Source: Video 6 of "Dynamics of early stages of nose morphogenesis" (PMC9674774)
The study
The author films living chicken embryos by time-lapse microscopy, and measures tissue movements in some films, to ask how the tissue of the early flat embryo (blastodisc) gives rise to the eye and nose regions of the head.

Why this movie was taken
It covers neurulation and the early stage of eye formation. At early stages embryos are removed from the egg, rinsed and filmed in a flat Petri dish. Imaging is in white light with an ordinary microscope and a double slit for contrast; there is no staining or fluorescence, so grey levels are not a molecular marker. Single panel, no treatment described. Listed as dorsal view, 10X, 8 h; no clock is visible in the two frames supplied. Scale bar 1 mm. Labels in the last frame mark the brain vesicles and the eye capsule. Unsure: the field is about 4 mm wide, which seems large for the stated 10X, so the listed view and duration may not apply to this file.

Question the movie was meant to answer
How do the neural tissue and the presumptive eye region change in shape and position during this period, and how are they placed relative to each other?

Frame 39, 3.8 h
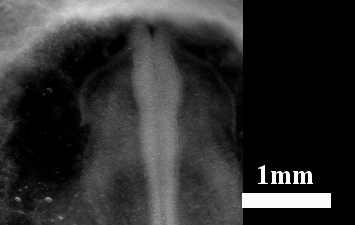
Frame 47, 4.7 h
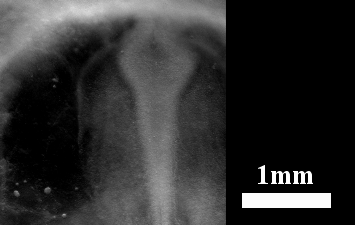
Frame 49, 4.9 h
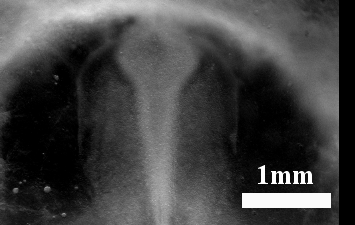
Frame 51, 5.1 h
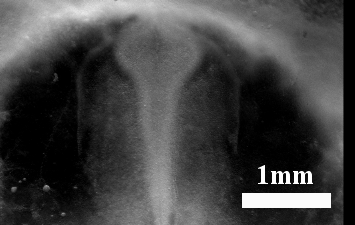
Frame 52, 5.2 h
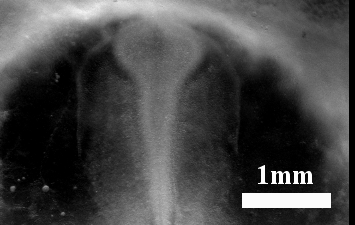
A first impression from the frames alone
The narrow fold tips disappear as the broad bulge comes to occupy the front. Seen: at 3.8 h the tips extend roughly 0.6 mm ahead of the widest level. That level moves forward more than nearby granules, the outline goes from diamond to bulb to a transverse form, and by 6.2 h no narrow front extension remains. Inference: tip tissue could be absorbed into the lobes, bent beneath the head, or widened in turn as a wave of widening recruits successive front levels without cells moving forward. Known: cells at the anterior neural border contribute to olfactory placodes, so the fate of this tissue bears on the nose.

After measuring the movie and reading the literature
Front brain folds shorten as eye lobes widen
In a filmed chick embryo the narrow front tips of the closing brain seem to vanish as the eye lobes swell, but tissue-texture tracking, and one other embryo with a clearer front, suggest that the tips stay at the front midline, look shorter from above and are overtaken by the lobes.

Two tests the interpretation needs, labelled tip cells and a side view, do not exist for this embryo. What follows is about shape and texture, not cell fate.

As the chick neural tube closes, the brain's front first looks like two narrow fold tips ahead of a slight bulge, then a bulb, then a crossbar. The reader saw this correctly. From frame 39 to 61 the widest level moves about 44 px forward and the width doubles from 50 to 105 px, with some trace failures and scatter at f57-63. Granules move only 15-26 px. Tip-to-bulge distance falls from about 57 to 22 px. The front edge does not retreat; the tips lose a separate outline as the lobes come level and the front blurs against the opaca.

The front segment shortens in 3 of 3 embryos. Here, in three of four flow settings, the foremost rows keep 30-38% of their length, the bulge 67-76% and tissue behind 80-87%, while the bulge roughly doubles in width. The fourth setting drifted. In Video 7 the front keeps 0.76 and the rear 0.96 (one setting). In Video 2 tip-to-widest roughly halves from f45 to f72, but later values depend on head rotation and two of three rise again.

The reader offered absorption, bending or a wave. A wave is unlikely: tissue of the widest rows ends beside the later widest level, though the level gains up to about 10 px on it. Absorption is unlikely for the foremost tissue, which stays at the front here; in Video 2, the one embryo with a clear front, two small knobs remain there to the end. The rear of the narrow segment does widen 1.6-1.9 times and may partly join the lobes. Bending cannot be excluded: a ventral view shows the cleft on the underside, and fate mapping shows neighbouring ectoderm hinging under the head (PMC4330794).

Video 8 is no replicate but this recording mirrored. Its bar, Fig. 4B's bar and this movie's bar disagree, so the 0.6 mm and the hours are not absolute.

The best account is ordinary optic-vesicle formation, mapped in chick in 3D as side-to-side stretch (PMC5432036) with A-P shrinkage across the forebrain (PMC9278851). The source paper describes the flow and shows the shape change in Figs 5A and 6A; I found no measurement of the tips. What remains is whether shortening is truly concentrated there or is tilt. The link to the nose is untested.

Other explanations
1. Ventral bending or tilt of the tip, adding to the apparent shortening. For: projected front area falls to very roughly half (inference); in Video 9 the cleft between the lobes is seen on the ventral side; PMC4330794 reports neighbouring median ectoderm hinging under the head by HH8. Against as sole cause: knobs remain on the dorsal outline in Video 2, 1 embryo. About 55% as contributor, 15% as main cause. Needs a side view; cannot be run.

2. Tip tissue absorbed into the lobes. Against: seeds at rows 34-44 stay at the front in this embryo (1 of 1 tracked to the crossbar) and the Video 2 knobs persist (1 of 1). For: row 54 tissue widens 1.6-1.9 times, so the rear of the narrow segment may partly join the lobes. About 8%.

3. Travelling wave of widening without cell advance. Against: widest-row tissue moves 37-41 px while the level moves about 44 px. For: the level gains up to about 10 px on the tissue, and front rows do widen. About 5% as main cause.

4. Blur or opaca masking only. For: front contrast is lost after f43. Against: the lobes measurably advance, and Video 2 shows the change without the opaca. Explains why tips look gone; about 5% alone.

5. Drift or splicing. Against: granules move only 15-26 px and frames are continuous. Under 1%.

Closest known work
Nearest: PMC5432036 (opened by keyword), Nat Commun 2017. Chick forebrain deformation maps from SS5 to SS13; globally aligned medio-lateral stretch, not local growth, is the predominant mode, and cell rearrangement is proposed. Same stage and tissue change; labelled cells in 3D, while this movie is unlabelled and 2D.

PMC9278851 (opened by keyword): chick optic-vesicle elongation by medio-lateral stretch and A-P shrinkage across the entire forebrain, independent of division. Same widening plus shortening; the passages read do not single out the fold tips.

PMC4330794 (opened by keyword): median preplacodal ectoderm hinges under the closing rostral neuropore; the pituitary primordium is separate from the olfactory placodes. Bears on rival 1.

PMC12830808 (abstract only): chick forebrain fate map with growth towards the eye.

PMC9674774 is the source. Left as new: only the hint that shortening in projection is strongest in the tip segment.

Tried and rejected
Per-row gradient edges failed against mesenchyme and opaca, replaced by path tracing whose f57 and f59 failures were discarded and whose f62-63 scatter is reported. Same-sequence flow inversion (error 0.004) is not a real test, so independent reverse flow was run. The coarse flow setting (1.5/10 px) was rejected for drift. Video 8 rejected as replicate; Video 9 too late. Foremost seeds of Video 7 (lateral 0.63) not interpreted because the notch is closing. Video 2 after f76 not used because it depends on rotation. Searches 25-27, 29, 30, 32, 36 gave no paper on these tips in this view.

